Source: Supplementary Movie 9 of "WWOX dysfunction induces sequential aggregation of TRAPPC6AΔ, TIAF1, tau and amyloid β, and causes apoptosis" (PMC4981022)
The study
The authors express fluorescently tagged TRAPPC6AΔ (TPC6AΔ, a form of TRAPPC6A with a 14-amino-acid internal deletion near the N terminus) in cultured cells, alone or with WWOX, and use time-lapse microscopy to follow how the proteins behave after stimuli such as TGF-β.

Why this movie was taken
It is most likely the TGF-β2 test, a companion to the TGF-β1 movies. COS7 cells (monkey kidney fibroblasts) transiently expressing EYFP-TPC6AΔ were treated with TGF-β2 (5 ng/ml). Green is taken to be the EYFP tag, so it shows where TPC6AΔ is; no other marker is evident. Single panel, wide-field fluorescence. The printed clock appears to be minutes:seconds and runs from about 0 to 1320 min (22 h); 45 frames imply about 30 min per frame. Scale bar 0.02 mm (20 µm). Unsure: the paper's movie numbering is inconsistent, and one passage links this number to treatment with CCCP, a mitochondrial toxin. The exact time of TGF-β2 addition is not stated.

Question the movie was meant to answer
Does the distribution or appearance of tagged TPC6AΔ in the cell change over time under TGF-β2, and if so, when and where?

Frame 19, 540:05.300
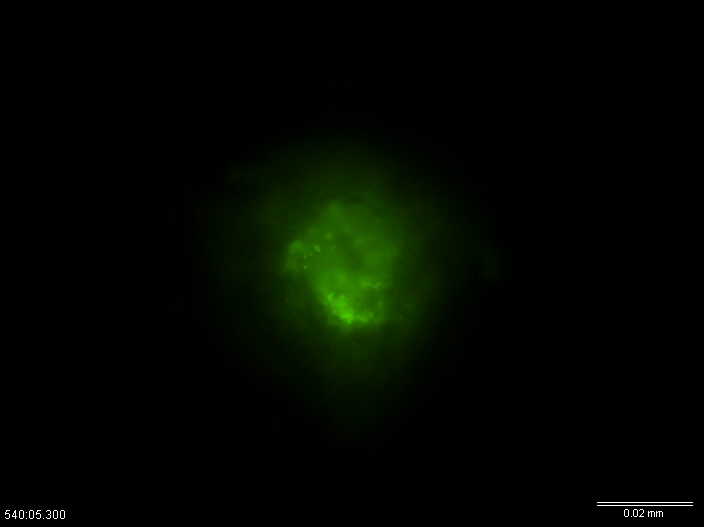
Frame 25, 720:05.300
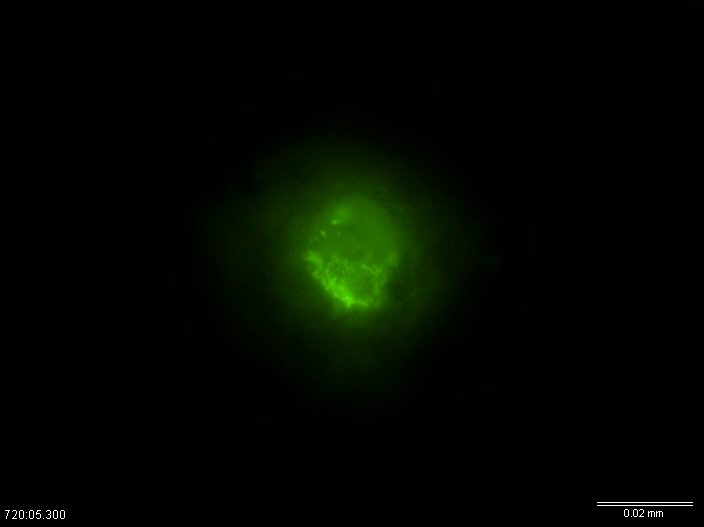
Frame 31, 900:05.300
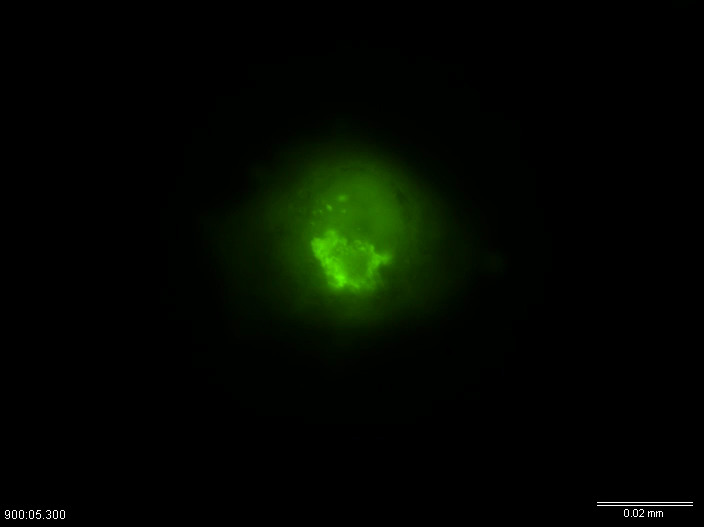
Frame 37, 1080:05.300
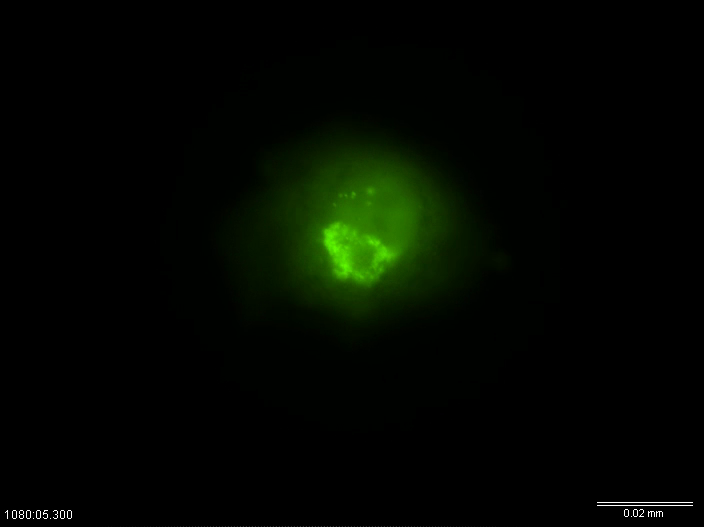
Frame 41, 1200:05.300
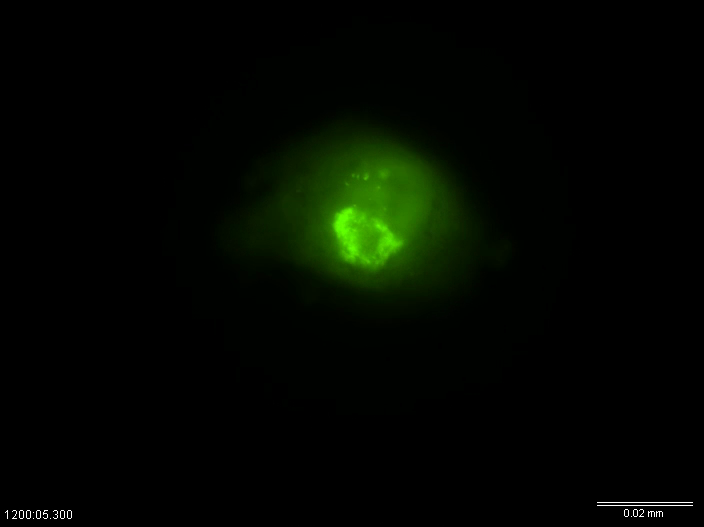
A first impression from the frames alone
A large TPC6AΔ body crosses the nuclear region and merges with the domain, while the puncta beside its path stay behind. Frames: a hazy patch near the top of the puncta row becomes an elongated body by 780-810 min, extends toward the domain, touches it by about 840 min and is gone as a separate body by 900 min. The puncta keep their row. Inference: its path overlies the presumed nucleus, so it may travel over or under the nuclear surface rather than around its edge. The selective capture suggests that at least two classes of TPC6AΔ structure exist, one competent to move and fuse or pack, the other tethered. The slow speed, micrometres over hours, suits a large body with intermittent traction or dragging rather than a single carrier. The patch sharpens before it moves, so a focus change could contribute.

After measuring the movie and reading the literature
Stray protein mass joins main perinuclear cluster
In one filmed cell, one micrometre-sized patch of tagged TRAPPC6AΔ appears to move across the projected area of the presumed nucleus to the main cluster over several hours, while the two tracked small spots beside its path keep their distance from that cluster.

The evidence is one event in one cell, and the tests that would settle the mechanism (nuclear and compartment markers, 3D, fast frames, microtubule or dynein inhibition, photoconversion) cannot be run on this file.

The event itself is in the pixels. A hazy patch lies beyond the far end of the puncta row from about frames 17-19. Measured against the brightest punctum it moves 6.3 µm between frames 23 and 28, 4.6 µm of it in the last 60 min. Over frames 19-30 the total is about 13 µm, but the first positions are noisy and the last two are clipped by my mask. A kymograph not seeded on the body shows the same path. At frames 27 and 28 the body is an island, with the gap close to nucleoplasm brightness; at frame 29 it touches the domain, and by frame 31 it is not separable.

The scene drifts upward. One punctum and the domain, followed independently, moved 38 and 35 px over frames 19-32, so the puncta do keep their distance from the domain. Until frame 26 much of the relative motion is the scene sliding past a nearly still body. Against a stronger claim, the nuclear rim gave a poor registration that differs from the puncta by about 3 µm, so puncta are not shown to be tethered to the nucleus. Sharpening was not confirmed, and the jump in domain area at contact proves nothing, since a similar jump occurs five frames earlier.

Hazy masses on both sides also become continuous with the domain by eye, and the cell footprint falls by about a fifth. I favour general gathering of perinuclear material in a contracting cell (0.6), with changing projection as the main rival (0.2). Aggregate or membrane, active transport or dragging, fusion or apposition, and over or under the nucleus are all open. 'Two classes' is only a description.

No other opened movie repeats it (0 of 5, about 8 cells), but none forms a comparable ring, so this neither refutes it nor tests a TGF-β effect. The paper reports aggregation after TGF-β2; the text read and Figs 5 and 6 do not show this event, and the numbering leaves the treatment uncertain.

The nearest opened paper filmed small aggregates being incorporated into perinuclear aggresomes in live COS-7 cells (PMC1090566); Golgi recompaction is a second precedent (PMC7290758). What remains new is a single-cell example with another protein.

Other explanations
1) Cell rounding changes the projection of structures at different heights (0.2 as main cause, likely contributor). For: steady shrinkage, blurred start, rim and puncta displacements differ by about 3 µm. Against: puncta-domain spacing changes by only about 0.6 µm while the body moves 6.3 µm in f23-28. 2) Patch fades and the domain grows an arm (0.08). For: 30 min frames; domain lip already present. Against: isolated island at f27-28 with gap gray 111-112 against nucleoplasm 104-105. 3) Focus change reveals different material (0.07). For: patch hazy at first, uneven contrast. Against: puncta and ring remain trackable; gradient/contrast has no trend. 4) Body inside the nucleus (0.05). Cannot be excluded without a nuclear marker; no direct evidence for it.

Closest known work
Nearest: PMC1090566 (opened, passages and Discussion): EB1-ΔN2-GFP in live COS-7. Smaller structures move to and incorporate into perinuclear aggresomes, cytoplasmic aggregates coalesce first, microtubule dependent. Same: cell line, overexpressed deletion protein, incorporation. Differs: imaged at 5-30 s with markers and drugs. Left as new: only a single-cell example with TPC6AΔ, with a path over the presumed nuclear area and nearby puncta not captured. Others: PMC6322900 (opened, passages) polyQ aggresomes grow by recruiting clusters, under 3% actively transported. PMC7290758 (opened, passages) in RPE1 the Golgi spreads along the nuclear envelope and recompacts by directional movement of fragments. PMC5165196 (opened, passages) overexpressed TRAPPC6AΔ accumulates perinuclearly in A549. PMC4414138 (opened, passages) TPC6AΔ aggregates in COS7 after WWOX knockdown, no such event in passages read. PMC9033585 (opened, passages) aggresome assembly at the centrosome. PMC3261171 (not opened; search abstract only) TRAPP subunit overexpression disturbs microtubules.

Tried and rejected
Arm growth: line profiles, gap persists at f27-28. Drift: puncta and domain drift together, body does not. Saturation: none f24-31. Nuclear frame from the right rim: low correlation and it disagrees with the puncta by about 3 µm, so not used as reference. Sharpening: no trend. Domain area step: rejected as merger evidence, similar step at f24-25. Mitochondrial identity from Movie 8: band-passed green-red correlation 0.27 at frame 1 (0.00 shifted), then 0.09-0.25, with red up to 12% saturated; bleed-through possible and another cell, so undecided. Domain values before f16 picked up the caption bar, one kymograph and one registration script failed, and puncta track after f34 jumped; none is used.

